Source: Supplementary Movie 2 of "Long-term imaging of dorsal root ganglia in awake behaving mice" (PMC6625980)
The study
The authors fix a metal mount to the lumbar vertebrae of mice and seal a small glass window over the L4 dorsal root ganglion (DRG), which holds the cell bodies of sensory neurons. They use it for two-photon imaging of these neurons in awake, vertebrae-restrained animals.

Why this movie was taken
It is part of the baseline description of DRG neurons in an awake mouse, imaged repeatedly over 21 days; no stimulus is described for it. Sensory neurons express the calcium sensor GCaMP6s (Thy1-GCaMP6s mice; shown in grey, brighter when calcium rises), located in the cytoplasm of the cell bodies. There is one panel; a label gives the day (Day 1 in the first frame, Day 21 in the last). The related figure lists sessions on days 1, 2, 7, 14 and 21, so the movie probably joins several recordings end to end, with the clock restarting each time; this is inferred. The printed clock reads 00:00 in the first frame and 01:15 in the last, probably min:sec. The paper gives 1.3–1.7 frames per second. Scale bar 50 µm.

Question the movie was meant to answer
Can the same cell bodies be recognised from session to session, and how does their calcium signal behave within and between sessions?

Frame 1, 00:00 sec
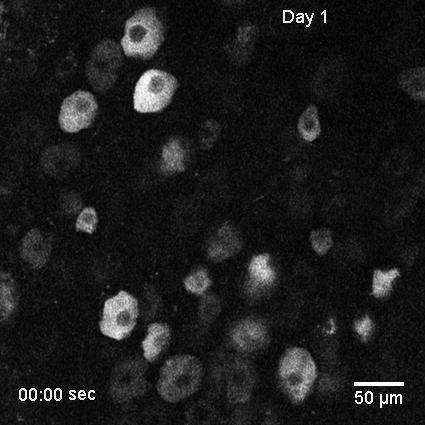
The L4 dorsal root ganglion houses the cell bodies of sensory neurons that report touch, position, temperature and pain from the hindlimb. Each neuron is pseudounipolar: its single stem axon splits, one branch running to the periphery and one to the spinal cord. Spikes travelling past that junction can also invade the soma, where voltage-gated calcium channels open. Calcium then binds GCaMP6s, which brightens within a fraction of a second and fades over a second or more, so at this frame rate it would report bursts better than single spikes. The somata receive essentially no synapses and are wrapped by satellite glia, which presumably occupy part of the dark space here along with axons and non-expressing neurons.

On Day 1 the ganglion holds some two dozen visible somata, from about 20 to over 40 µm across, consistent with a mixture of sensory classes. Sharply focused cells keep the sensor in the cytoplasm and out of a dark round nucleus, a sign of healthy neurons without obvious sensor overload. Their uneven brightness could reflect expression, resting calcium or depth, so one frame cannot reveal who is firing. The recordings will test whether this constellation of cells persists and whether individual somata fire spontaneously in the awake animal.

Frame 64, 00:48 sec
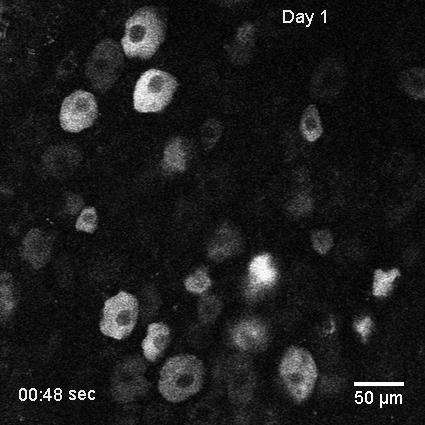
Two neurons take on calcium in different ways while most of their neighbours hold steady. The neuron near the centre of the ganglion climbs slowly: its GCaMP6s signal rises mainly over the first 25 s or so, by more than a third, and is still high at 48 s with no decay. A single brief burst should have faded within seconds, so this soma is probably firing repeatedly, letting calcium enter faster than pumps and mitochondria clear it. Slow release from internal stores could also contribute.

The large neuron at the lower edge instead makes a true transient. Its cytoplasm brightens from about 31 s, peaks roughly 75% above rest at 35–36 s, and loses half of that gain in about 5 s, leaving a low shoulder at 48 s. Its outline and dark nucleus stay put, so a spike burst invading the soma explains this better than focus. A one-frame disturbance at about 30 s precedes it, so a movement by the animal may have driven the discharge. Spontaneous activity is also possible: in other awake, uninjured mice about 14% of L4 neurons show it (PMC11058805).

A dim soma above and to the right of the central cell also starts to brighten at about 32 s, roughly 2.5-fold by 48 s. Slow calcium entry or a local depth change could explain it, but better-focused neighbours barely change.

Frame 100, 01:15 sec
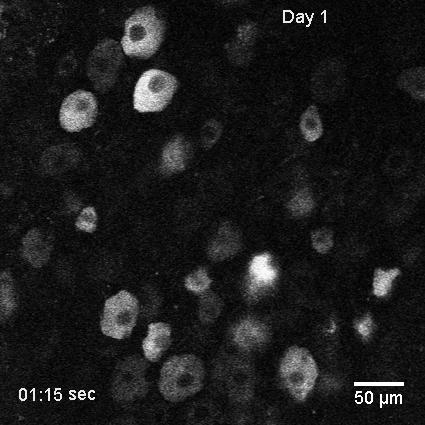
The central neuron now holds its calcium at a high level instead of continuing its clear climb: its GCaMP6s signal stays bright from 48 to 75 s, with no obvious decay or separate flashes. Because the sensor would dim within seconds once calcium was cleared, entry must be roughly keeping pace with extrusion and mitochondrial uptake. Sustained firing is a reasonable guess, as in a slowly adapting afferent held under steady load, but the soma's brightest part looks close to saturation, which could hide further rises or individual bursts. Chronically raised calcium in a stressed cell would look similar, and its blur prevents a check for a dark nucleus.

Other neurons move independently. The large lower-edge neuron finishes clearing its transient and ends only about 10% above rest. The sharply focused lower-left neuron loses about a third of its signal by 59 s, partly recovers by 65 s and falls again. Its cytoplasm and nucleus dim in proportion without blurring, which favours falling calcium, although movement cannot be excluded. The dim soma above and to the right of the central cell keeps brightening, to about four times its starting signal. Its surroundings show too little depth change to account for this easily, so a slow calcium rise is at least as likely as a focus shift.

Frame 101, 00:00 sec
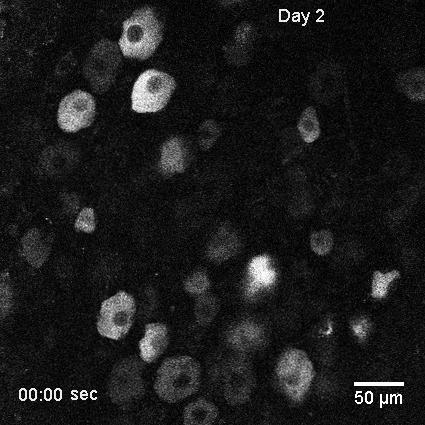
The same neurons are back in the same arrangement a day later, so the ganglion has kept its architecture under the window. This is expected of post-mitotic somata held in place by satellite glia and connective tissue. Individual outlines and dark nuclei match Day 1, and most cells have similar GCaMP6s brightness, suggesting stable expression and resting calcium.

The central neuron is already bright as this session opens. The gap was not recorded, so its calcium may have stayed high overnight or fallen and risen again, perhaps because restraint reloads the same afferent. Starting high makes a lasting calcium disturbance more plausible than it seemed on Day 1, although its earlier lower level argues against simple sensor overexpression.

The dim soma above and to its right is back near the low level at which it began Day 1. If its late rise on Day 1 was calcium, the cell has cleared it since; a different depth would look similar. A slightly different imaging plane does probably explain the ring-shaped neuron that has become distinct at the lower edge.

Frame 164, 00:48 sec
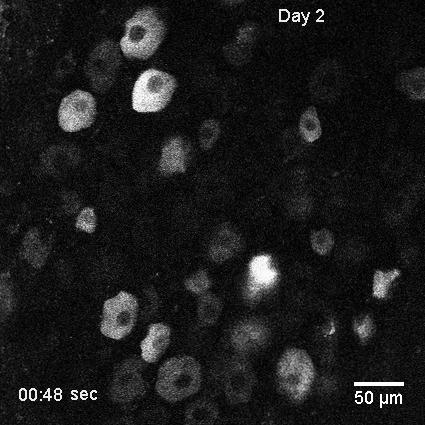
The central neuron keeps its calcium high but not fixed. The unsaturated flank loses about a fifth of its GCaMP6s signal by 24 s, recovers slowly, then steps up at about 38 s to roughly 15% above its starting level, while the near-saturated core broadens. A soma pinned at a fixed level by sensor overload or irreversible damage should not vary like this, so changes in calcium entry, perhaps from a lull and renewed firing, are plausible. The core's saturation prevents any reading of spike trains.

Tissue movement offers a competing explanation. The ring-shaped neuron at the lower edge loses part of its signal over the same period, as expected if the imaging plane shifts slightly in depth, and part of the central cell's change could have the same origin. The dim soma above and to the right of the central cell becomes only slightly more visible, too little to separate calcium from depth.

Most other somata hold their brightness, and the sharply focused ones keep dark nuclei, so the awake ganglion shows little detectable activity beyond this one cell.

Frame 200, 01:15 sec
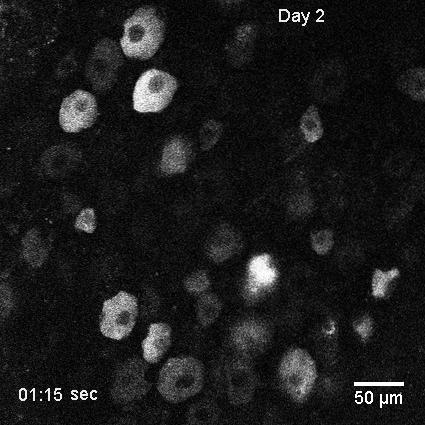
The ganglion stays in nearly the same state to the end of the Day 2 session: the central neuron keeps its calcium high. Its near-saturated core barely changes from 48 to 75 s, while its dimmer lower flank slips by roughly a tenth, so the small gain seen earlier has levelled off. The cell has now stayed bright throughout this session, so calcium entry and clearance are probably balanced at a raised set point. Tonic firing could maintain this, but so could impaired calcium handling. The absence of any recovery keeps the second possibility open, and saturation may hide fluctuations.

The dim soma above and to the right of the central cell brightens by about 40% at 65–68 s and holds there. That repeats its late rise on Day 1 at a smaller scale. A calcium rise is possible, but small focus shifts continue here, slightly softening the nucleus of the small neuron in the upper right and fading the ring-shaped cell at the lower edge, so depth may contribute. The other well-focused neurons keep their brightness and nuclear exclusion, consistent with stable resting calcium and little burst firing, although isolated spikes could be missed.

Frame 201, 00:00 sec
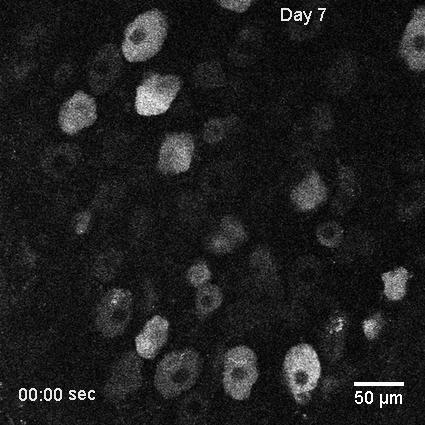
Five days later the ganglion still holds its map of neurons, but the central cell has lost its intense GCaMP6s signal. Only a faint soma lies there, at the same distance and direction from the small neuron on its left as the bright cell was. If this is the same neuron, its calcium has fallen to a low level, so the earlier rise was reversible and a permanently overloaded cell becomes less likely. A change in depth could also have removed most of it from view, and loss of the cell cannot yet be excluded.

The depth clearly differs. Two lower neurons show crisp nuclei, one of them only a dim shape on Days 1 and 2, while the ring-shaped neuron seen at the very edge on Day 2 is faint and the small upper-right neuron has faded. The formerly dim soma above and to the right of the central cell is now distinct, so depth governs part of its brightness, though this does not explain its rise within Day 1.

The lower-left neuron is much dimmer and carries bright specks, possibly autofluorescent lipofuscin granules. Most other well-focused somata still exclude sensor from their nuclei, consistent with continued health.

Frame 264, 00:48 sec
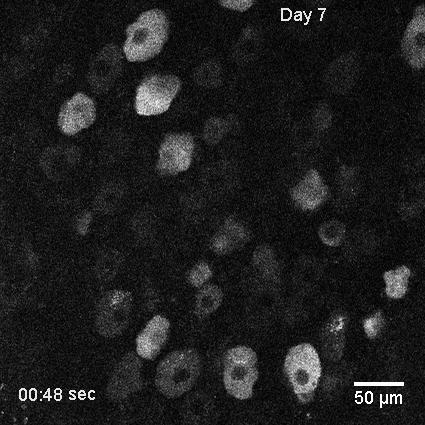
The ganglion is quiet: over 48 s no soma shows a large rise or a clear flash and decay of GCaMP6s, so most afferents are probably firing sparsely or not at all, although single spikes could be missed. The largest brief change is in the lower neuron with a bright band beside its nucleus, which gains nearly a fifth at about 35 s and falls below its starting level by 44 s. A weak calcium response is possible, but two other somata brighten slightly at the same moment, so a depth shift may produce it. No neuron near the centre regains the intense signal of Days 1 and 2. If the earlier active cell is still in view, its calcium now stays low, so restraint alone does not reliably drive it.

The bright specks in the lower-left neuron, and in a dim soma at the lower right, stay clustered within their cells without flashing or spreading through the cytoplasm. This fits lipofuscin or sensor trapped in lysosomes better than calcium release, but the movie cannot separate those two. The faint body of the speckled lower-right cell shows slightly better at the end, probably from a small focus shift. Sharply focused neighbours keep their dark nuclei and steady brightness, consistent with stable resting calcium.

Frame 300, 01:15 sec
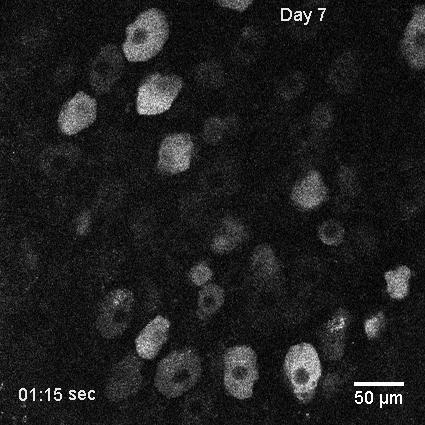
The ganglion stays quiet to the end of the Day 7 session: no soma shows a clear flash and decay of GCaMP6s, and no neuron near the centre regains the intense signal of Days 1 and 2. Over this 75 s recording, afferent firing was therefore probably sparse, though isolated spikes could be missed. The faint soma near the centre does brighten a little toward the end but remains far below the earlier high state. The gain is too small and gradual to call firing, and a depth shift would do the same. If it is the earlier active neuron, its calcium can settle at different levels on different days, but its identity remains unproven.

One faint soma in the upper right becomes visible only at the end. A weak calcium rise is possible, but the lower-left speckled neuron's nucleus also looks clearer and the bright band beside a lower neuron's nucleus fades, so a slight depth shift is more likely. The speckled cells keep their clustered granules, still without the spread through the cytoplasm that calcium release would produce.

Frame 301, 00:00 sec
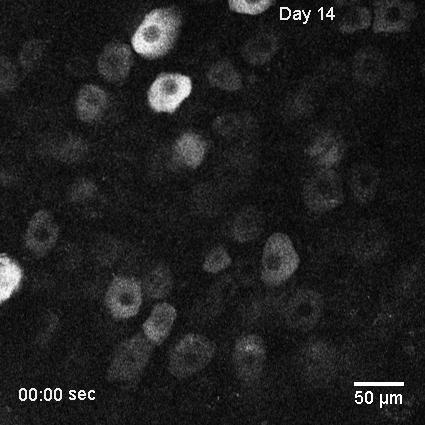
A week later the ganglion still keeps its constellation of somata: the upper-left cluster and the lower-left group are recognisable after a small shift and a change of depth. Cells fade toward the lower right while several toward the left sharpen, probably because the optical plane cuts the tissue at a different angle, so apparent losses there are not evidence of cell death.

The speckled lower-left neuron now shows smooth cytoplasm around a clear nucleus, arguing against progressive damage. Specks instead appear in a lower neuron that was mostly even on Day 7, fitting granules clustered at one pole of each soma and seen only at some depths.

No soma near the centre is near saturation. One just to the right has come into focus with moderate GCaMP6s and a dark nucleus; if it is the earlier active cell, it survived and recovered. Two upper-left neurons are brighter, but one frame cannot separate raised calcium from focus. The intense soma at the left edge is probably the one cut off there at moderate brightness on Days 1 and 2; more of it may now lie in the field, so its intensity alone does not show raised calcium.

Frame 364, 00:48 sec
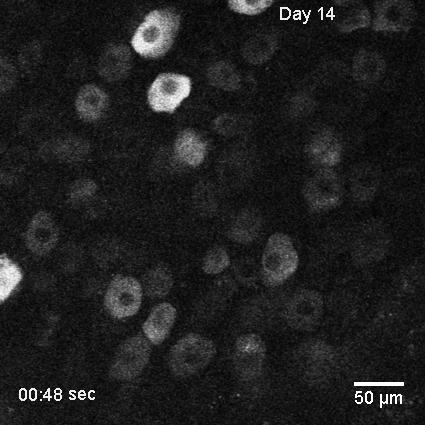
The moderately bright neuron just right of centre takes on a large calcium load and then clears it, the clearest event in this session. Its GCaMP6s edges up before 16 s, ramps steadily from about 17 s, and peaks at 34–37 s at roughly twice its starting level. It then collapses to near its starting level by 41 s and stays there to 48 s. Its outline and dark nucleus stay in place while neighbours show no matching change, so calcium entry explains this better than a focus shift. A rise lasting some 20 s suggests a long train of spikes, perhaps at increasing rate, invading the soma. The fall within about 4 s suggests firing stopped abruptly, since GCaMP6s in large DRG neurons decays with a constant near 2.6 s after electrical stimulation (PMC6709205). The trigger, perhaps a held posture or spontaneous discharge, is unknown.

The return to baseline shows that this neuron still clears calcium two weeks into imaging. If it is the cell active on Days 1 and 2, lasting damage becomes less likely, but its identity remains unproven.

The two bright upper-left neurons stay comparatively steady, fitting high expression or stable resting calcium better than bursts.

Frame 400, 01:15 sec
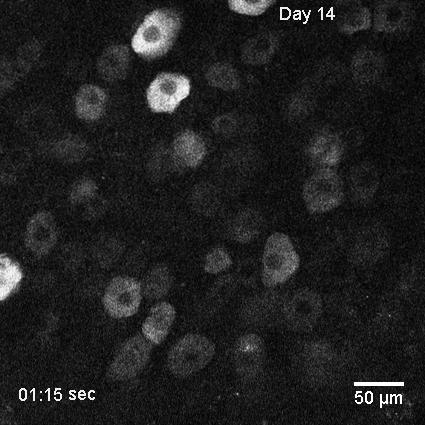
The neuron just right of centre fires again soon after its long response. Its GCaMP6s rises from about 48 s, peaks near 50 s at about half the height of the earlier event, and is back to its resting level by 53–54 s. The dark nucleus and outline stay fixed while neighbouring somata change by a tenth or less, so this is probably a short spike burst that the cell clears within seconds. A smaller rise follows at about 66 s and fades only partly by 75 s. The afferent therefore discharges in repeated bouts of different length rather than as one isolated event, unlike the sustained high state near the centre on Days 1 and 2. Each bout is followed by clearance, which argues against a failing calcium pump.

The two bright upper-left neurons and the one at the left edge hold roughly the same intensity, again favouring high expression or a stable calcium level over bursts, although near-saturation could hide small changes. A smaller upper-left soma loses some contrast around its nucleus while the specks in a lower neuron look more compact, which a slight depth shift explains. Those specks stay at one pole without calcium spreading through the cytoplasm, so they still fit stored granules better than calcium release.

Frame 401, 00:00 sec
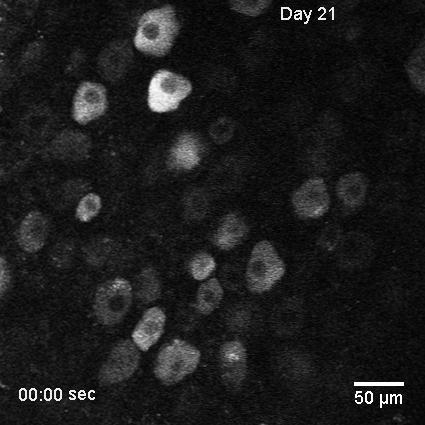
The ganglion keeps its neurons three weeks after the first session: the upper-left cluster, the lower-left group and the neuron just right of centre that fired on Day 14 are all recognisable, many with dark nuclei, so these somata have survived and still exclude the sensor. Cells in the lower and right parts have moved roughly 10–15 µm relative to the upper-left cluster, so the tissue has probably tilted or deformed slightly. That also explains somata fading at the upper right while a small one appears below the centre.

The lower-left neuron again carries specks at one pole, as on Day 7, after looking smooth on Day 14. This strengthens the idea of long-lived granules, probably lipofuscin or lysosomal sensor, seen only at some depths.

The neurons at the left and top edges are much dimmer. Their calcium may have fallen since Day 14, but both are cut off by the field and focus has changed. The neuron that fired starts somewhat brighter than the level it settled at on Day 14, so it may already hold raised calcium, although depth also differs.

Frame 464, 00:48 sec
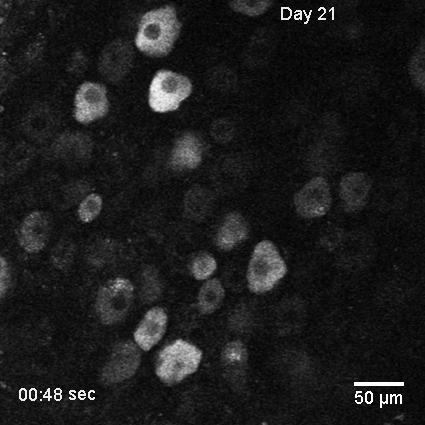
Two sensory neurons raise their calcium on separate schedules. The large tapered soma to the right of and below centre, probably the one that fired on Day 14, works in bouts: it falls from a raised level in the first 11 s, rises modestly at about 14 s and again at 28 s, returns to its lowest level by 37 s, then climbs steeply from 42 s. The large soma at the lower edge, which also fired on Day 1, gains a little at about 14 s, then jumps at 37–40 s to about two thirds above its starting signal and stays there. Each brightens through its cytoplasm within a steady outline while the small cells between them barely change, so calcium entry, probably from spike bursts invading the somata, explains this better than a focus shift. The major rises are about 10 s apart, arguing against one shared drive for both; separate spontaneous discharges or different sensory inputs are possible.

The speckled neuron to the right of the lower-edge soma brightens by about a quarter for a few seconds as that soma jumps, then dims again. A shared input could explain it, but a small soma in the left part dims at the same moment, so the tissue may have moved. The other speckled cell keeps its granules in place, and the bright upper-left neurons stay comparatively steady.

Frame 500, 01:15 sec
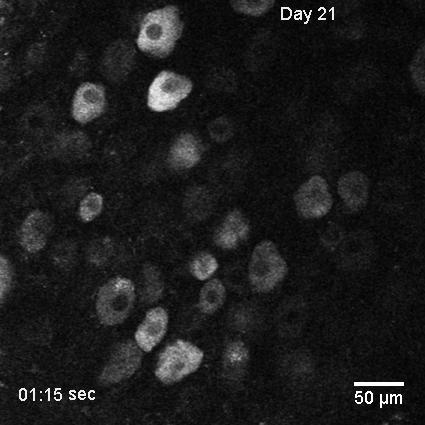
The tapered neuron completes a series of calcium bouts and then clears them. Its GCaMP6s peaks at 50 s at nearly three times its lowest level, falls by 53 s, rebounds at 55 s to about twice that level, and makes a smaller rise at 62–63 s before settling to its dimmest at about 71 s. Each bout fades within a few seconds and its small neighbours barely change, so the cell is probably firing in bursts of declining size, with pumps and uptake into stores restoring calcium after each. A slight brightening at 75 s is too small to call a new burst.

The lower-edge soma stays bright for over 30 s, peaking at about 57 s and then slipping from about two thirds to just under half above its starting level. This favours sustained entry, perhaps from repeated firing, over one brief burst, although slow clearance remains possible. A soma on the right brightens by about half after 50 s while its specks become less distinct. A slow calcium rise or a local depth change would both do this.

Three weeks after the first session, recognisable somata therefore still raise calcium, and at least one clears it repeatedly, on its own time course. Activity varies more between sessions than the cellular map does.

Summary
Sensory neuron somata in the L4 ganglion receive almost no synapses. Spikes from the stem axon can invade them and open calcium channels, and GCaMP6s then reports the balance between calcium entry and clearance. Most somata held fairly steady brightness and dark nuclei, so large calcium rises were confined to a few cells, though single spikes could be missed.

On Day 1 a central neuron gained calcium mainly over 25 s and stayed high to 75 s, while a large lower-edge neuron made a transient peaking at 35–36 s and nearly cleared it by 75 s. On Day 2 the central neuron was high throughout, with a dip at 24 s and a step at 38 s. On Day 7 only a faint soma lay there and no convincing transient appeared. On Day 14 a tapered neuron at a similar position ramped from 17 s, peaked at 34–37 s, cleared by 41 s and fired again at 50 s. On Day 21 it rose in repeated bouts, largest at 50 s, while the lower-edge neuron jumped at 37–40 s and stayed high. Repeated firing probably drove these changes, but no spikes or stimuli were recorded.

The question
The movie answers this partly. Recognition is clear for the upper-left cluster and lower-left group, which recur in all five sessions (compare Day 1 at 00:00 with Day 21 at 01:15). It fails for several lower-right somata, seen through Day 7 but not found on Days 14 or 21, probably because the plane tilted.

Calcium behaviour is mostly stable within sessions, with few active cells showing slow rises, plateaus and transients lasting seconds. This fits other awake uninjured mice, where about 14% of L4 neurons were spontaneously active (PMC11058805). In the authors' awake-versus-anaesthesia movie, several somata likewise change up to 3.5-fold awake and vary much less under anaesthesia, so such changes are unlikely to be only optical. Between sessions, brightness differs, but depth shifts confound resting calcium. One field and 75 s per session cannot establish activity rates.

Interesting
1. One neuron may switch between sustained and transient calcium states. The central and tapered somata lie about 65 µm from the same small neighbour to their left, so they are probably one cell (moderate confidence). Position-dependent afferent firing or recovery from stress could explain the switch. Volumetric registration, axonal recording and monitored posture would test this.

2. The large lower-edge neuron cleared most of its Day 1 transient within tens of seconds but held calcium for over 30 s on Day 21. Since it can clear calcium, a longer discharge is likelier than slow clearance on Day 21 (moderate confidence). A one-frame disturbance just before the Day 1 event hints at movement as a trigger. Filmed hindlimb movement with controlled stretch and touch would help.

3. Polar specks stand out in somata with dim cytoplasm, including the lower-left neuron on Days 7 and 21. Lower diffuse GCaMP6s signal may unmask granules, perhaps lipofuscin or lysosomal sensor (low to moderate confidence). Spectral imaging, sensor-free controls and lysosomal staining would separate these.

